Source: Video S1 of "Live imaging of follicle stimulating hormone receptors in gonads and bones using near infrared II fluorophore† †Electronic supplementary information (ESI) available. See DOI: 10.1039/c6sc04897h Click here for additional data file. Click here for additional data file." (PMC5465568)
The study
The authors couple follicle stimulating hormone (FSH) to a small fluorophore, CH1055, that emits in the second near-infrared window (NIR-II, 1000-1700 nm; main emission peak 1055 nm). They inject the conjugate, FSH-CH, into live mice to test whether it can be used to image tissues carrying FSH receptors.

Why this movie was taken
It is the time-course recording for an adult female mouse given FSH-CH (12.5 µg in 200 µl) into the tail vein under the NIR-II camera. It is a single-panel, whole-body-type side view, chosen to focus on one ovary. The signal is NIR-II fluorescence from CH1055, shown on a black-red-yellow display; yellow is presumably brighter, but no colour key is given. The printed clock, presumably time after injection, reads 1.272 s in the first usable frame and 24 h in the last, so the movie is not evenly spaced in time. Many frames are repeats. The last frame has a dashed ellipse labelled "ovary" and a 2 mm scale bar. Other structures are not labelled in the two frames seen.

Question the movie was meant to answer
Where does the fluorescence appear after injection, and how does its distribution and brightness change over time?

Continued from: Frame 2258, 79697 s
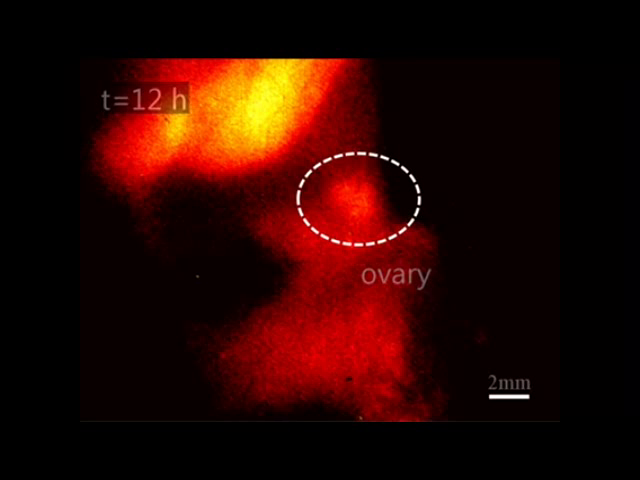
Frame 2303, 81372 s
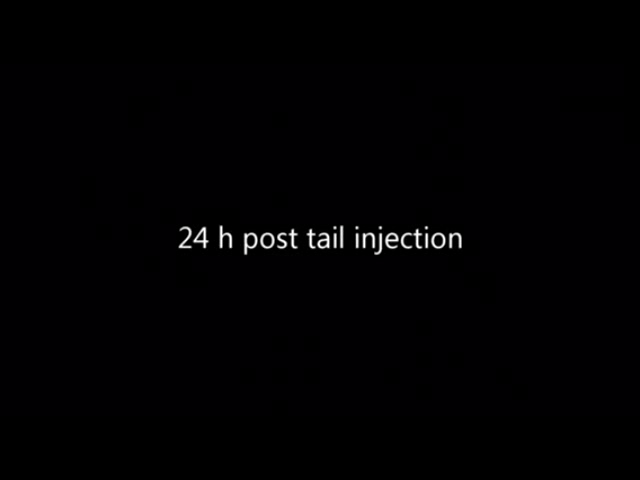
The mouse's tissues are not shown here: a title card carries the record from 12 h to 24 h after injection, so the darkness is not loss of FSH-CH from the ovary or kidney.

Those unseen 12 h should favour clearance over delivery. In other work, FSH leaves rodent blood over hours, so little new conjugate is probably reaching the follicles, and granulosa cells would be losing what they hold through dissociation, recycling or lysosomal breakdown. The dye adds a complication: CH1055 may stay in a cell after the hormone has been digested, so lasting fluorescence need not mean intact FSH or an occupied receptor.

If the ovary is emptying, its contrast with neighbouring tissue should fall below that at 12 h; a still-distinct spot would suggest slow turnover or trapped dye. Follicles also change across the four- to five-day oestrous cycle, so receptor numbers may have shifted meanwhile.

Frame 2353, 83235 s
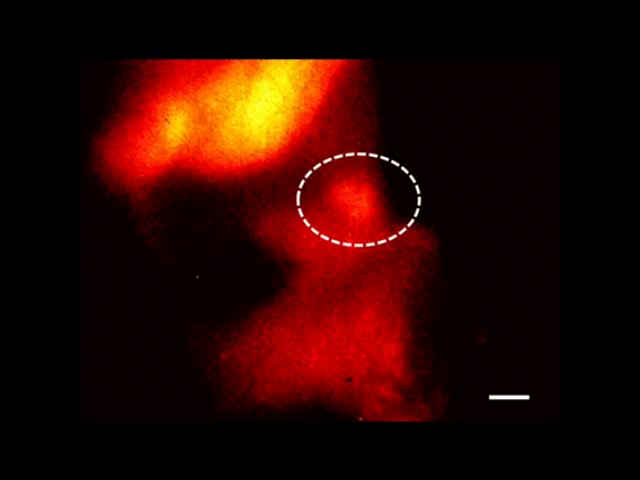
The view labelled 24 h gives no independent evidence of what the ovary has done since 12 h, because it appears to be the 12 h picture shown again. The circled ovary, the two-peaked kidney region, the ragged outline of the tissue farther along the body and even the fine grain match, and every tissue has the same brightness. A breathing mouse that had been repositioned between earlier views would not return to the identical pose, and random camera noise would not repeat. One of the two labels is therefore probably attached to the wrong image; the movie cannot say which.

The ovary's late store of FSH-CH or its dye is still real in that one picture. The spot is about 2 mm wide, if the bar is 2 mm, peaks about 7 mm from the brightest part of the probable kidney, and is about twice as bright as its surroundings. It could be conjugate on granulosa-cell receptors, CH1055 left in lysosomes after the hormone was digested, or dye trapped in follicular fluid. The question I posed at the title card, whether the ovary empties between 12 and 24 h, cannot be answered here. The matching brightness must not be read as slow turnover.

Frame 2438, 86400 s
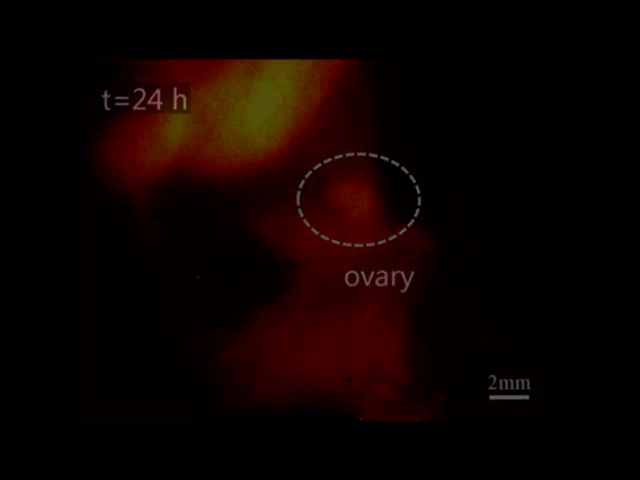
The mouse's tissues show no new change: the clock stays at 24 h, and the ovary, kidney region and tissue farther along the body hold their positions and brightness. The closing darkening is a video fade, since the printed labels dim with the tissue, so it is not loss of FSH-CH.

The 2 mm label confirms an ovarian store about 2 mm wide, with its peak about 7 mm from that of the probable kidney, but this view duplicates the 12 h one and adds no later measurement. Over the whole record, conjugate entered the tissues at about 30.5 s, reached the ovary on its first pass at about 32 s and filled the kidney over the next few seconds. The ovary then rose only in step with its surroundings for two minutes. By 1 h it stood out 2.4-fold, and it remained a local spot at 2 h, at 6 h and in one later picture labelled both 12 and 24 h. That lasting store fits capture by FSH receptors on granulosa cells, probably followed by internalisation and slow breakdown. Proof would need excess unlabelled FSH to block the signal, unconjugated CH1055 as a control, and ovarian sections showing dye in granulosa cells.

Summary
FSH-CH travels in the blood, leaves capillaries and can bind FSH receptors on the granulosa cells of ovarian follicles, while kidney and liver help remove it. In this mouse, tissues showed only faint baseline patches, pulsing probably with slow breathing (about 45 per minute), until about 30 s. Conjugate then arrived abruptly. The flank filled at about 31 s, the ovary lit as a small spot at about 32 s, and the kidney filled more slowly and outshone the flank from about 36 s. Superficial vessels emerged from 43 s. Through 145 s the ovary rose only in step with its surroundings, about 1.2 times as bright, so this phase probably reports blood and early leakage, not binding.

By 1 h the vessels were no longer distinguishable, and the ovary was a discrete spot about 1.5 by 2 mm, 2.4 times as bright as its surroundings. At 2 h ovary and flank were both about 1.5 times brighter, so the ovary had no gain of its own. At 6 h it outshone the broad flank and was about twice its immediate surroundings. It looked dimmer in the view labelled 12 h, and the view labelled 24 h is the same picture. Selective ovarian gain between minutes and 1 h, then persistence for hours, fits receptor capture and internalisation, neither of which was seen directly.

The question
The movie answers where the signal goes clearly, and how brightness changes only partly. Fluorescence appears in the flank (31 s), ovary (32 s) and kidney (34 to 36 s), then in distinct superficial vessels (43 to 59 s). The kidney keeps rising slowly and does not decline within the first 145 s. The ovary lasts as a local spot at 1, 2 and 6 h and in one later view. The kidney region outshines it in every late view.

Brightness cannot be compared safely across the late views: the mouse was repositioned, the rise from 1 to 2 h looks like a change of exposure or display, the kidney saturates at 2 and 6 h, and each time point is probably one held image. Because the 12 and 24 h views are duplicates, the movie shows nothing about change between those times, and which label is right is unknown. Without blocking or free-dye controls, receptor binding is not shown.

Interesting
The ovary lights within about 2 s of the dye's arrival, long before receptor capture could matter, and gains on its surroundings only between 145 s and 1 h. This suggests a perfusion phase followed by slower capture, perhaps limited by passage into follicles, which lack internal capillaries. I am confident of the first-pass spot, moderately sure of two phases and unsure of the limiting step. Injecting an untargeted protein of similar size carrying CH1055, with fixed camera settings and timed ovarian sections, would separate them.

The kidney fills several seconds behind the flank and stays bright for hours. Proximal tubule cells may retain filtered conjugate, or dye left after the hormone is digested. I am confident of the persistence to at least 6 h and moderately confident of the cause. Kidney sections, plus gel analysis of kidney and urine for intact FSH-CH, would test it.

Tissue farther along the body keeps a diffuse glow at 6 h and in the later view. It could be leaked dye, excretion through bladder or gut, or FSH receptors outside the ovary, which remain debated (PMC6369633). I have low confidence in any one. Dissection with organ-by-organ imaging, with and without excess unlabelled FSH, would identify it.

